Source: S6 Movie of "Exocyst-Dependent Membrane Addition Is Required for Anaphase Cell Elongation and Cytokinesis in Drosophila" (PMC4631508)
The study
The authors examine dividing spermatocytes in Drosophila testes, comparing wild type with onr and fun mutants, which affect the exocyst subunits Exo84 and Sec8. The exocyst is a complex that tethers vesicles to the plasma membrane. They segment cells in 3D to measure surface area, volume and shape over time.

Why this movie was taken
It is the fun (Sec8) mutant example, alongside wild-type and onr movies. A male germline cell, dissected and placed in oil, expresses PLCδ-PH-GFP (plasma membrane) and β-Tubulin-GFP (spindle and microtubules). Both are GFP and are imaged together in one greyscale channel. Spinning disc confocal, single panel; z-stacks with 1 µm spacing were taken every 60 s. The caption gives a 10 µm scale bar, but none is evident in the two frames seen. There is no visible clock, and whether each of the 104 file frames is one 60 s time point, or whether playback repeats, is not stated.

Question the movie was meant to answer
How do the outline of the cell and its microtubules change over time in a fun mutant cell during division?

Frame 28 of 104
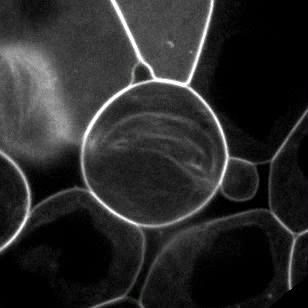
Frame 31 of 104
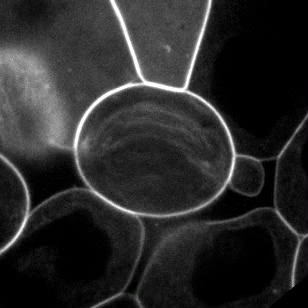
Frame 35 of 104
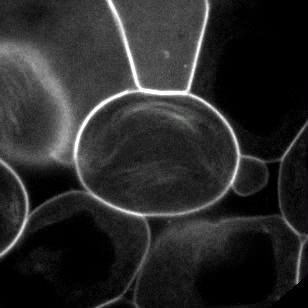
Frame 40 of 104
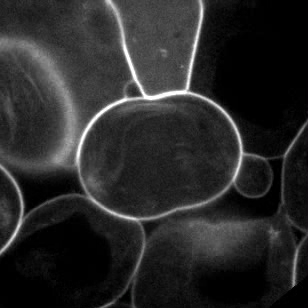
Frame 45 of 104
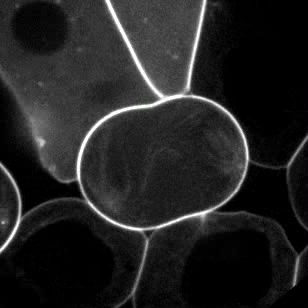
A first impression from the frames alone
Elongation stops before any furrow forms, so the defect precedes ring ingression. Seen: the cell lengthens along the spindle from about frame 30, plateaus near 14% by about frame 33, and first indents only around frames 39-40. It does not lengthen further while the furrow tries to ingress. Earlier notes put the wild-type cell at about 45%. Inference: the first visible failure is in whole-cell anaphase elongation, and the furrow stall comes later. That fits a surface-area limit from impaired Sec8-dependent delivery. However, an ellipsoid of this shape needs only about 1% more surface than a sphere, so a limit this early would imply almost no spare membrane. Otherwise polar relaxation or spindle pushing is impaired instead.

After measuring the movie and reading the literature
Mutant cell's lengthening stalls around furrow onset
One fly sperm-precursor cell lacking normal exocyst function lengthened by about a tenth in four frames and then nearly stopped, while one wild-type cell kept lengthening as it pinched in two; the source paper already reports this failure to elongate as a main result.

A dividing cell that keeps its volume needs more surface to become longer and then two. The claim is that the fun (Sec8) cell fails at lengthening before its furrow appears. The decisive test, 3D surface and length in many cells, cannot be run on these single-plane files; the counts here are one fun cell and one wild-type cell.

The fun cell is round and stable to frame 29, lengthens 10.5% in four frames, then stays near 12% to frame 44. Its lower flank flattens and turns concave between frames 36 and 40. Several measurements weaken the claim. The upper flank, pressed by a neighbour, is already concave at frame 31. The waist keeps narrowing and a fitted axis creeps to 16.6%. At frame 45 the displayed plane appears to change and length jumps to 16-20%, so the plateau probably under-reads the true length.

The wild-type cell does not stall. Both flanks turn concave at frame 35, three or four frames after lengthening starts, at +9.5%, and it reaches 36-39% while furrowing. In percentage terms the fun cell is therefore no shorter at first indentation. But the wild-type cell begins non-round, about the shape that the fun cell reaches at its plateau, so the percentages are not like for like. The onr cell leaves the plane and the myosin movies lack outlines, so the stall is not repeated in a second mutant cell.

The paper answers the population question. Its title and Fig 4 report failed elongation and surface addition: fun surface rises 2.0% (n = 10) against 26.1% (n = 8), and aspect ratio peaks at 1.4 against 2.4. Mean aspect ratio already diverges before the wild-type furrow time (by eye). A sample fun trace in S4 Fig has a similar shoulder, and Fig 4C probably shows this cell. The authors discuss a limited membrane reserve, residual gene function and polar relaxation. My ellipsoid estimate of 1-1.6% extra surface fits their 2%, so 'almost no spare membrane' is consistent with their data.

Best explanation: impaired membrane delivery limits elongation and furrowing together (about 65%, inferred). The main rival is that lengthening depends on a constricting ring (25%), with precedents in fly neuroblasts and Dictyostelium. Neither is tested here. The elongation deficit is real and already published; the strict order of failures within a cell remains unproven and of low interest.

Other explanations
1. Elongation is limited by ring constriction rather than membrane (25%). For: wild-type lengthening is mostly concurrent with furrowing (Fig 4I); in fly neuroblasts with trailing chromatids the first elongation phase depends on assembly and constriction of a wide ring (PMC5569077); in Dictyostelium furrowing and surface gain need each other (PMC7156592). Against: mutant rings form, and the fun ring narrows to about 0.72 of its starting diameter before failing (Fig 3B, n = 8); internal membranes are abnormal. Test needed, not possible here: 3D surface in a ring-blocked control.
2. Polar relaxation or cortical stiffness (5%). The authors mention it; untested there and here.
3. Weak spindle pushing (3%). Poles reach the cortex and bundles bow, which suggests pushing is present; bowing was not measured or compared across genotypes.
4. Plane change or neighbour contact accounts for the whole effect (2%). Both clearly distort its size and timing, but the published 3D averages confirm the deficit.

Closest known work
Nearest: PMC4631508, the source (opened): same genotype, probably same cell, same conclusion, measured in 3D. Left as new: only the within-cell timing of plateau versus indentation, for one cell, which is not secure.
PMC7156592 (passages opened): Dictyostelium; surface changes little to the elongation stage and then rises about 20% from furrow onset; furrowing and surface gain are mutually required. Different organism, no exocyst mutant.
PMC5569077 (passages opened): fly neuroblasts; two elongation phases depending on ring and then myosin efflux. Links ring and elongation; membrane supply not the subject.
PMC9550178 (passages opened): lipid delivery in fly spermatocyte cytokinesis; cites the source for Rab11; no elongation time course in passages read.
PMC5303273 and PMC4006750 (not opened; search openings only): Rab1 and GOLPH3 in spermatocyte cytokinesis.

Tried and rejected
- Upper-flank curvature as a furrow clock in fun: not trusted because of contact, but reported, since it goes against 'no furrow'.
- Percentage length at furrow onset as a fair cross-genotype comparison: downgraded, because wild type starts non-round.
- First wild-type segmentation leaked at stage jumps (frames 12, 17); redone outward from frame 33. Late frames remain uncertain.
- onr central cell as second mutant: leaves the plane; other onr and wild-type cells are cut by the frame edge.
- Sqh-GFP movies for whole-cell length: outlines too weak.
- Ellipsoid surface estimate: rough check only, third axis unseen.
- Digitising Fig 4: file not in the sandbox, so curve values are read by eye.
- Positive control: the curvature measure does detect the obvious wild-type furrow.

